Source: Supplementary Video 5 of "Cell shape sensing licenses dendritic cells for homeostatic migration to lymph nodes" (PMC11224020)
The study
The authors squeeze immature mouse dendritic cells, grown from bone marrow, to defined heights (2, 3 or 4 µm) under a ceiling held up by micropillars, and test how the cells respond to the imposed shape and which actin regulators and other proteins are involved.

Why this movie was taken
It compares living dendritic cells from normal mice (WT, left panel) with cells from mice lacking WASp (KO, right panel), a protein that activates the ARP2/3 actin-nucleating complex. Both are confined at a height of 3 µm. The image looks like grey transmitted light with no fluorescent marker; the two panels differ in background and contrast. The printed clock runs from 30 min to 210 min over 61 frames, which works out at about 3 min per frame, although the caption gives a 2 min interval. No scale bar is visible in the frames supplied, and the pixel size is not given.

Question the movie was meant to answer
What are the condition, shape and behaviour of confined dendritic cells with and without WASp over this period?

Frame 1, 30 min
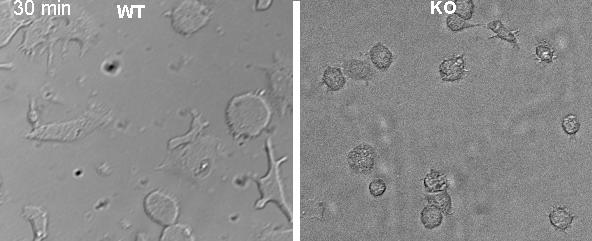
Immature dendritic cells normally patrol peripheral tissue, sampling their surroundings and squeezing through narrow gaps. Their shape depends on an actin cortex, myosin contractility and branched actin networks nucleated by ARP2/3, which WASp helps activate. In zebrafish neutrophils, confinement induces a WASp-dependent central actin network that pushes back on the surroundings (PMC12889812), and nuclear deformation can engage the shape-sensing lipase cPLA2 in dendritic cells (PMC12853782). Here a 3 µm ceiling flattens the cells, testing whether those lacking WASp keep their integrity, shape and motility under this load.

By 30 min the WT cells already take several forms: some are rounded with smooth margins, one is elongated, one extends branched, stiff-looking arms, and others spread into thin, ragged sheets. They can evidently still form broad and branched protrusions under the ceiling. Most KO cells are compact and round, with granular interiors and short spikes, though one near the top is elongated and faces a neighbour's thin thread. The spikes could be filopodia made by formins or other nucleators without WASp, or retraction fibres. In the close-up, a smooth-edged cell keeps a crisp outline, a larger granular one already has an indistinct margin, and neighbours press together.

Cell sizes cannot be compared between panels without scale bars, and a single frame cannot establish motility or viability.

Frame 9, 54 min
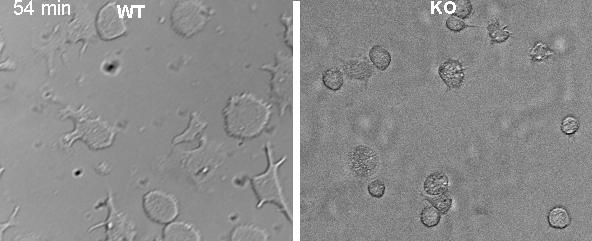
The WT cells keep rebuilding their protrusions under the ceiling, but only some turn this into displacement. The elongated cell swings its long axis round, draws its trailing end in after 42 min, and by 54 min is a compact body with branched arms on one side, having shifted less than its own length. That probably reflects competing protrusions without stable polarity. Other WT cells do travel, entering or leaving the field, while the large round cell keeps a ruffled rim and the stiff-armed cell stays put.

KO cells remain active at their edges but hardly move. The elongated one shortens into a spiky, compact shape, several others lose spikes and become smoother, and the clustered trio shifts its contacts, its middle cell tightening into a rounder body. Edge remodelling without WASp probably uses other actin nucleators and myosin contraction. The large granular KO cell, which already lacked a crisp boundary, grows fainter, which could mean flattening, damage or focus drift, so its viability is uncertain.

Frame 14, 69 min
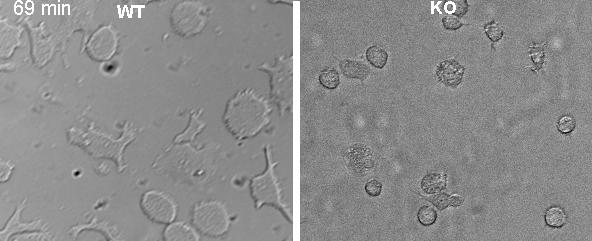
The WT cells redirect whole protrusive fronts within minutes, which fits a branched actin network that can be dismantled on one side and rebuilt on another. The branched cell pushes a lobe out on its armed side at 57 min, spreads into a ragged sheet, and by 69 min has a fork on the opposite side, with little net travel. A neighbour at the lower edge frays into a ragged sheet as it moves in, then settles into a smooth oval, so the rounded and spread forms are interchangeable states. An oval cell near the top glides about half its own length without obvious arms, probably by contractility or a thin lamella.

KO cells still change shape: one in the lower trio rounds up at 66 min, then stretches into a spindle by 69 min. Most, however, share only a small common shift, which blurred marks in the background share too, so it is stage drift. The faint granular cell gains a smooth round profile from 60 min, possibly its nucleus, a vacuole or a bleb; its viability remains unresolved.

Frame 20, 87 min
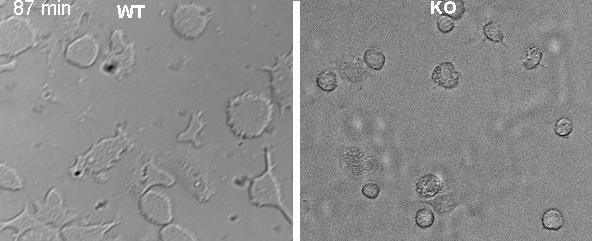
The WT cells now show real migration. One ragged cell leaves the crowd near the top by 72 min, heads down with a broad thin front and a narrower rear, then turns sideways and back, covering about three body lengths by 84 min. Its speed and turns suggest that the leading lamella quickly assembles and is replaced, with weak, transient adhesion. A smooth oval cell deforms against its neighbour at 81 min, then opens into a ragged front and slides past it by 87 min, further evidence that smooth and ragged forms interconvert. Another ragged cell descends from the top to a blurred particle by 87 min. The branched cell instead alternates fronts and stays near its place.

Two KO cells lose contrast and outline: the pale one between two round neighbours, and the former spindle in the trio, which flattens to a triangle by 78 min, then nearly vanishes, leaving only a faint margin. Adjacent cells stay sharp, so focus drift is unlikely. Extreme thinning fits the trio cell best, because it pales as it fans out, but lysis is not excluded. Another KO cell elongates, then rounds up, without travelling.

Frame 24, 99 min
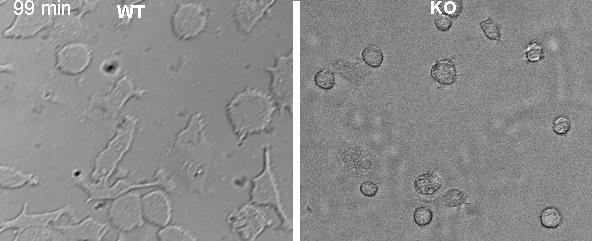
The WT cells keep migrating by polarising and then pulling their rears free. The branched cell, held at its rear beside a dark particle, narrows and extends its front from 90 to 96 min. By 99 min it has detached and advanced, leaving the particle behind, so probably actin growth at the front and myosin contraction behind overcome a local attachment. The cell at the blurred particle does the same, drawing its rear off that spot by 99 min. A third, probably the earlier traveller, leaves the lower crowd and stretches into a long strip along two oval neighbours, showing how readily WT cells deform around obstacles. The cell that slid past an oval neighbour settles beside it, smooth-edged, by 93 min.

KO cells remain largely in place, with one exception. The nearly vanished cell in the trio regains texture at 96 min and a compact outline by 99 min, so its thinning was reversible spreading, and KO cells can spread without WASp. Its body re-forms farther from its neighbours than before, so spreading and contraction have carried it a short way. The pale upper cell and the large granular one are fainter still, so damage remains plausible there.

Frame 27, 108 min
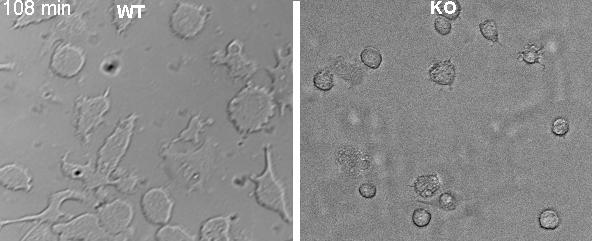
The WT cells keep reversing and re-forming fronts, and their neighbour contacts prove temporary. The strip-shaped cell beneath the ragged, elongated one loses its taut form after 102 min. At 105 min a long arm links the dark particle to the lower-left crowd, its owner unclear where cells overlap; by 108 min it has been replaced by a curved process, and a ragged sheet surrounds the particle. This is probably protrusive probing; uptake is not shown. The two oval neighbours separate by 105 min, so their junction was weak. The ragged cell above backs away from the elongated one, while another moves down from the top edge to meet the large ruffled cell.

KO cells reshape, mostly in place. The trio cell contracts at 102 min about one cell diameter from where it rounded up at 66 min, thins at 105 min and is compact again at 108 min with fine side processes, strengthening the case for reversible spreading without WASp. A small spiky cell re-extends its spikes at 108 min. The pale upper cell persists at low contrast, thinly spread between its round neighbours.

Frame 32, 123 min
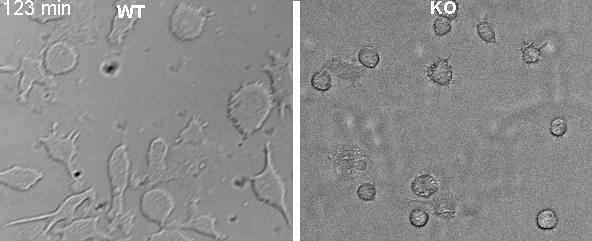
The WT cells migrate by repeatedly polarising: a thin front leads while a narrow rear is drawn in. The sheet around the dark particle stretches across it at 111 min, pulls clear by 114 min and heads up past its neighbours with a long tail, reaching the round cell by 123 min. The particle stays behind, so this contact did not end in uptake. The ragged cell above then settles its own tapered rear on the particle by 120 to 123 min with a spiky front facing away, which suggests that the spot is adhesive. The elongated cell beside it flares at its upper end at 114 min, then gives up that front, tapers into a smooth club and slides toward the lower crowd by 123 min. A third cell leaves the large ruffled one, its sheet leading and a rounded knob trailing (probably a uropod or the nuclear region), before also becoming smooth and club-shaped.

KO cells again reshape with almost no displacement. The trio cell is compact until 114 min, then thins to a faint patch by 123 min, so cyclic spreading remains likelier than lysis. The spiky cell only rearranges its spikes. This suggests edge activity without effective polarity or traction; other WASp-null dendritic cells and macrophages fail to build podosomes (PMC3037472).

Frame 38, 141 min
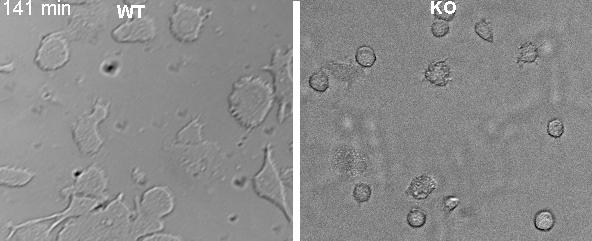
The WT cells re-form their fronts quickly enough to pass around neighbours and cross open ground. The ragged cell beside the upper round cell wraps under it at 126 min and extends a long arm with a forked tip by 129 min. It then abandons that arm for a broad sheet and pulls free by 135 min, so the thin arm probably probes while the lamella carries the body. It probably crosses the blurred particle at 138 min and becomes the smoother cell at the top by 141 min. Another cell descends from the top, bends into a crescent and leads with a broad front, trailing a narrow rear. The long-standing elongated cell turns ragged and merges with the lower crowd by 132 min, so even a slow WT cell can leave its place. The cell anchored on the small dark particle swaps sides, drawing in its spiky front and joining that crowd, so that attachment only delayed it.

KO cells still barely travel. The trio cell stays thinly spread until 138 min, then contracts into a small compact body by 141 min. This repeated recovery again argues against lysis and suggests contractility persists without WASp. The spiky cell smooths, then regrows spikes in place.

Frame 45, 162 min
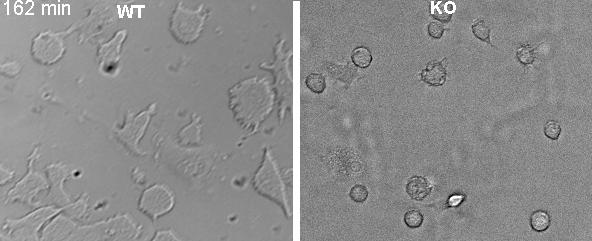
The WT cells keep converting competing arms into a single front and retracted rear. The smooth cell at the top branches beneath the ruffled one at 144 min, crosses open ground by 147 min, and splays several arms at 150 min. By 156 min it has one broad front heading down and a long thin tail, which is mostly drawn in by 162 min. Actin at the winning front and myosin behind probably resolve that contest. The crescent cell descends into the lower crowd by 147 min, while the small dark particle is left free by 156 min. A new arrival from the top reaches the blurred particle at 162 min.

KO cells mostly rework spikes in place. The trio cell shrinks to a bright body at 144 min, then becomes a larger, refractile spindle by 156 min, so it is probably thicker or condensed. The same cell was bright and round at 66 min before it spread, so strong contraction is likelier than early death, which is not excluded. Its body now lies nearly one and a half neighbour diameters from where it rounded up at 66 min, so this one KO cell has moved a little, far less than the WT travellers.

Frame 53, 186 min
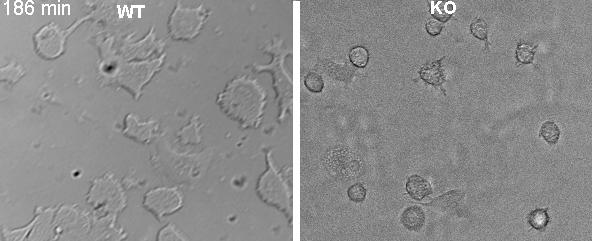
The WT cells keep coupling front extension to rear release, even where the rear sticks. The cell on the blurred particle keeps its downward heading: by 168 min its front has spread beyond the particle while a long tail trails back to the top crowd. The tail is drawn in by 171 min, the rear pulls off on a thin tether at 174 min, and the cell becomes a smooth pear at 177 min and spreads ragged edges again by 186 min. The next arrival squeezes down past the upper ruffled cell as a long strip at 177 min, then turns and spreads a broad sheet around the same particle by 186 min, so that spot probably offers adhesion. A lobe from the lower crowd likewise sweeps over the small dark particle at 165 to 168 min and leaves it behind by 174 min.

In the KO trio, the refractile spindle elongates by 165 min, spreads thinly by 171 min, shows a ruffled edge at 177 min and ends as a faint fan with a narrow tail toward its neighbours. This renewed spreading makes death unlikely. Its lower round neighbour becomes broader and less crisp, possibly through flattening or early damage. An isolated round cell turns bright and spiky from 168 min, probably rounding up under contraction, while other KO cells mainly rework spikes in place.

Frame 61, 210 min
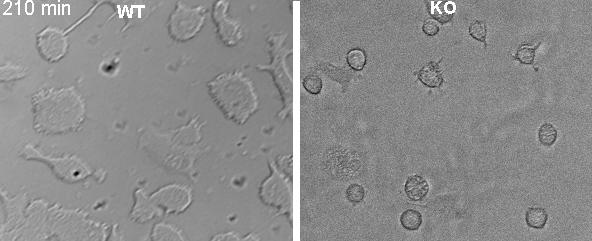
The WT cells switch between polarised travel and radial spreading. The cell on the blurred particle advances away from it by 195 min, frees its rear, and by 207 min has probably become the large, ruffled, round cell nearby, as if its front had opened around the whole margin. A cell from the lower crowd does likewise around the small dark particle, with a circular rim by 201 min, then extends one long arm by 210 min. The particle stays put, so again no uptake is shown. A smaller ragged cell skirts the thin sheet-like cell and presses against an oval neighbour.

KO cells still change shape without travelling. The trio fan briefly draws in and ruffles at 198 min, then thins almost to invisibility, so its final state is unresolved. Its lower neighbour regains a crisp outline, so its broadening was probably reversible flattening. The bright, spiky isolated cell flattens and smooths. Overall, loss of WASp here goes with poor displacement rather than absent shape change, probably through weak fronts or traction; viability needs a marker.

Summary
Confined dendritic cells move by assembling actin at a front, normally with help from WASp and ARP2/3, while myosin contractility draws in the rear. Under the 3 µm ceiling at 30 min, WT cells are round, branched or thinly spread, and most KO cells are compact with short spikes. Some WT cells enter or leave the field from the start, and from 72 min some can be followed over several body lengths, with a broad front and narrow rear. They keep reversing fronts, deforming past neighbours and freeing held rears through 186 min, and by 201 to 210 min some spread radially. Even the slow elongated cell joins the lower crowd by 132 min, while others, such as the large ruffled one, barely move.

KO cells rework spikes and outlines but share mainly a slow drift that the background shares. One cell in the lower trio thins (78, 105, 123 min), recompacts (108, 141 min), turns refractile (144 to 162 min), then spreads and thins almost to invisibility by 210 min. Between 66 and 162 min its body shifts nearly one and a half neighbour diameters away from its neighbours. Another KO cell, large and granular, never has a crisp boundary, loses most of its outline by 87 min and remains a faint patch.

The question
The movie answers this partly. On behaviour it is fairly clear: WT cells repeatedly polarise and travel (72 to 84, 114 to 123 and 147 to 162 min), whereas KO cells change shape almost in place, with one short displacement in the trio. On shape, WT cells form broad sheets and long arms, while most KO cells stay round or spiky (87, 162 and 210 min). Condition is unresolved: most KO cells keep crisp outlines to 210 min, but the granular cell's fading suggests damage in a minority. Without a viability marker, scale bars, matched contrast, an unconfined control or replicate fields, the movie cannot show that WASp loss alone causes these differences, or through which mechanism.

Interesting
1. The KO trio cell repeatedly thins and recompacts (78 to 144 min), ending farther from its neighbours. Another actin nucleator, perhaps ARP2/3 activated through WAVE, could drive spreading, with myosin restoring compactness. Reversibility is well supported; its cause and the cell's final state are not. Test with an actin reporter, a membrane-permeability dye, and ARP2/3, formin or myosin inhibitors.

2. WT cells repeatedly hold their rears or spread at two fixed dark particles (87, 123, 171, 210 min). The spots may be adhesive or attract sampling; no uptake is shown, and chance encounters are possible. Confidence is moderate. Compare dwell times at plain, integrin-ligand-coated and opsonised beads with those at random positions.

3. WT cells alternate between polarised travel and a ruffled, radial form (186 to 210 min), perhaps pausing to sample. The switch is fairly clear, although one cell's identity is only probable and the function is a guess. Track labelled cells with Rac activity and actin reporters while measuring antigen uptake.

